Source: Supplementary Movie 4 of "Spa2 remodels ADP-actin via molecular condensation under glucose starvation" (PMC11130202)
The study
The authors remove glucose from living budding yeast (Saccharomyces cerevisiae), which limits the cells' energy supply, and test which actin-binding proteins act on the actin network. Spa2 is a scaffold protein of the polarisome, a complex known to sit at the bud tip in growing cells.

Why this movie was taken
It follows Spa2 and actin cables together in the same living cells. Spa2-GFP is green; Abp140-Tomato, which marks actin cables, is red. It is a single two-colour panel. Cells were fixed to coated coverslips and imaged by spinning disc confocal microscopy. The supplement lists the treatment as glucose starvation, 0 to 5 min; a sister movie with the same two markers uses the drug 2-deoxyglucose instead, and the label in the frames does not name the treatment. The printed clock, apparently min:s, runs from 00:00 to 05:20 over 5 frames. Scale bar 2 µm.

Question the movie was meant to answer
Where are Spa2 and the actin cables relative to each other during the first five minutes of glucose starvation, and does the pattern of either one change?

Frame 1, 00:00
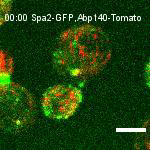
Budding yeast grow by polarised secretion. Formins assemble actin cables, and myosin V carries secretory vesicles along them to the growth site. Spa2 scaffolds the polarisome there, holding the formin Bni1 and its partners at the bud tip and, around cytokinesis, at the bud neck. Abp140 binds along filaments and so reports the cables. Cable turnover uses ATP, so removing glucose tests whether this scaffold and the actin network stay in place when energy runs short. In earlier live imaging, glucose loss spread actin patches into mother cells but respiring cells kept their cables; cable loss was seen in cells fixed with formaldehyde (PMC5349148).

At clock 00:00 Spa2 is still concentrated at discrete cortical sites, over a faint haze through the cells. The large central cell holds one compact Spa2 focus at its edge, overlapping Abp140, which fits a polarity site where cables begin. In the cell pair cut off by the field edge, dense Spa2 fills the junction and strong Abp140 streaks abut it in one partner, probably a neck late in the cycle. The small round cell instead carries Spa2 in patches along much of its cortex, so polarity is not uniform across the cells.

Abp140 elsewhere forms short segments and clumps. A single thin optical section would cut cables this way, so fragmentation cannot be inferred. Starvation may also have begun shortly before this frame.

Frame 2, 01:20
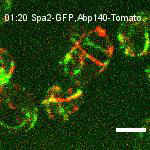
Long actin cables have come into view within 80 seconds, and Spa2 now forms strands of its own as well as lying along part of one cable. In the small round cell, where 00:00 showed only short segments, Abp140 marks a continuous cable about 2.5 µm long across the cell; Spa2 is strong along both end regions and about a third as strong in the middle. The central cell also has a long cable, plus dense Abp140 at its edge. Slower filament turnover and bundling as ATP falls could gather filaments this way, but that is a guess, and the haze seen at 00:00 has gone too, so a change of focus or image scaling between the two frames may contribute.

Spa2 is not simply following actin. The central cell's cable is largely Spa2-poor, while a Spa2 strand about 1.4 µm long runs roughly parallel to it with little Abp140. Spa2 also lines arcs in the far end of the cut-off pair's other partner. Such strands could be self-assembled Spa2 or Spa2 on filaments too sparse for Abp140 to show. The central cell's compact focus is smaller, at the same site, and has lost most of its Abp140. Other Spa2 patches lie around a small lobe-like region inside the outline the cell had at 00:00, so a bud is not shown.

The cut-off pair's junction keeps its dense Spa2, and Spa2 now also runs from it along the adjoining cortex, where the Abp140 streaks have faded. A newly visible cell with cortical Spa2 indicates a shift in focus or position, so cable growth and Spa2 recruitment remain unproven.

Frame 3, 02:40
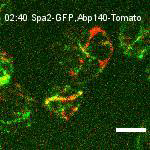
Spa2 and actin now share most of one cable. In the small round cell the cable spans the cell in nearly the same place after another 80 seconds, and Spa2 in its middle has roughly doubled while Abp140 there is unchanged, so this is a real change in the balance rather than dimming of Abp140. Spa2 has meanwhile fallen by about a third along one end region, so it is probably redistributing along the cable as much as accumulating. In growing cells, cables extend at about 0.3 to 1 µm/s and turn over constantly (PMC4480850), fast enough to rebuild one this long in seconds. This one is therefore probably stabilised, perhaps because filament disassembly slows as ATP falls, though a new cable on the same track would look alike.

The central cell behaves differently: its long Spa2-poor cable and the Spa2 strand beside it are no longer visible. Abp140 remains in dense patches at opposite ends, joined by thin lines around a signal-poor rounded region, perhaps a vacuole. A new thin Spa2 strand lies beside that region, with Abp140 along most of it, so here Spa2 and actin do meet. Spa2 has largely faded from the lobe-like region, including the former focus. A focus shift may explain much of this.

Dense Spa2 persists at the cut-off pair's junction and along the adjoining cortex. In the other partner Spa2 still forms an arc with little Abp140. Spa2 loss from polarity sites and its pairing with actin are thus not uniform.

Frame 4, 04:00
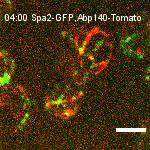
The shared Spa2-actin structure in the small round cell no longer reads as one continuous cable. Along its path Abp140 is uneven and has fallen to about 60% of its strength at 02:40. The two markers have also separated: Spa2 keeps a short bright rod in the middle, where Abp140 is about half as bright as before, and has weakened at the end where Abp140 remains. A dense Abp140 clump containing some Spa2 has strengthened at the nearby cortex. The cable may have been severed or rearranged into bundles, with Spa2 self-associating or staying on filaments too sparse for Abp140 to show; tilting out of focus could also break it. If the cable was stabilised, that did not keep it whole.

In the central cell, Abp140 now forms a thick arc. It starts at the cortex and curves inward around the signal-poor region, ending about 1.3 µm inside the outline the cell had at 00:00, so it looks like a bundle crossing the cell rather than a purely cortical one. This fits filaments gathering into fewer, thicker bundles. The arc ends in a compact spot of both markers, where the Spa2 strand lay, perhaps a condensed remnant. Most of the arc is Spa2-poor.

Dense Spa2 persists at the cut-off pair's junction. The Tomato background has risen about threefold, so dim Abp140 and weak overlap are less reliable here.

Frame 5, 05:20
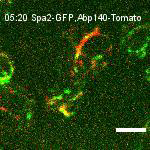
By just over five minutes, Spa2 lies along actin bundles in two cells but is not confined to them. The small round cell's dense Abp140 clump is now a short, thick bundle with Spa2 along most of it, and both markers share a thinner strand where one end of the old cable lay. This fits Spa2 binding or crosslinking filaments that starved cells no longer recycle normally, though bundling by other proteins could build the same structure.

The central cell's thick arc persists, with Spa2 now at points along its middle as well as at its inner end. Its opposite Abp140 patch has nearly gone, so actin retention is local.

Spa2 also forms spots and rods with little Abp140. The clearest is a spot at the round cell's edge, and a short rod lies in the central cell; they may be self-assembled Spa2 or Spa2 on sparse filaments. In the cut-off pair, dense Spa2 stays at the junction and still runs along the adjoining cortex, much as it has since 01:20. At the other partner's far end, the Spa2 arcs and rod of earlier frames are reduced to one compact focus.

The Tomato background has dropped back towards its earlier level. In the round cell Abp140 has fallen by about half since 01:20 and Spa2 by only about a quarter, so Tomato bleaching may exaggerate actin loss and make Spa2 look more actin-free than it is.

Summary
In growing budding yeast, formins at polarity sites assemble actin cables that guide secretory vesicles, and Spa2 scaffolds the polarisome there. Removing glucose limits the ATP that drives cable turnover. At 00:00 Spa2 was mainly cortical, and actin showed only short segments. At 01:20 long cables were visible: Spa2 overlapped both ends of the round cell's cable, while the central cell had a Spa2-poor cable and a parallel Spa2 strand with little Abp140. By 02:40 Spa2 covered most of the round cell's cable, and both central structures had gone. By 04:00 the round cell's cable was uneven and its two markers had partly separated, while a thick actin arc curved into the central cell. At 05:20 Spa2 lay along a short bundle in the round cell and parts of that arc. Actin thus seems to shift from short segments to long cables, then to fewer, thicker bundles, probably through slowed turnover and crosslinking, with Spa2 joining some of them. Wild-type cells in the paper's Abp140-only five-minute starvation movie also gather actin into fewer, brighter bundles.

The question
Partly answered. Both patterns change: Spa2 goes from mostly cortical sites (00:00) to partial overlap with actin cables or bundles, clearest in the round cell at 01:20, 02:40 and 05:20. Overlap is incomplete, because the central cell's actin is largely Spa2-poor at 01:20 and 04:00, and Spa2 also occurs with little Abp140. The junction keeps dense Spa2 throughout, and from 01:20 Spa2 also lines the adjoining cortex. The sister 2-deoxyglucose movie likewise shows Spa2 along actin by 01:20 and Spa2 retained at a neck. Few cells, 80-second gaps, focus shifts and Abp140 dimming limit this. The step from 00:00 to 01:20 is the least safe, because the first frame has a different noise level in both two-colour movies. Without an unstarved control or a visible treatment time, the movie cannot show that starvation caused the changes, or that Spa2 binds or bundles actin.

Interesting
First, Spa2 covered the round cell's cable at both ends before its middle (01:20 to 02:40). Spa2 in the middle roughly doubled with Abp140 there unchanged, while one end lost Spa2, so Spa2 may spread or redistribute along the cable. Confidence is low to moderate, with one cable; fast z-stacks and photobleaching of Spa2 on the cable would test this.

Second, Spa2 forms strands, rods or spots with little Abp140, from 01:20 (central cell and the cut-off pair) to 05:20 (round and central cells). They could be self-assembled Spa2, which forms condensates after an hour of energy depletion (PMC6838200), or Spa2 on filaments Abp140 does not show. I am fairly sure of the pattern, unsure of the cause; the 01:20 strand is the best case because Abp140 was then still bright. Phalloidin staining, latrunculin and glucose return would help separate these.

Third, the junction retains Spa2 while the central cell's focus shrinks by 01:20 and is faint by 02:40. A late-cycle neck might anchor Spa2 more firmly, perhaps through septins. Confidence is low, with one example here and no neck marker; synchronised cells with a septin marker, followed in three dimensions, would test it.

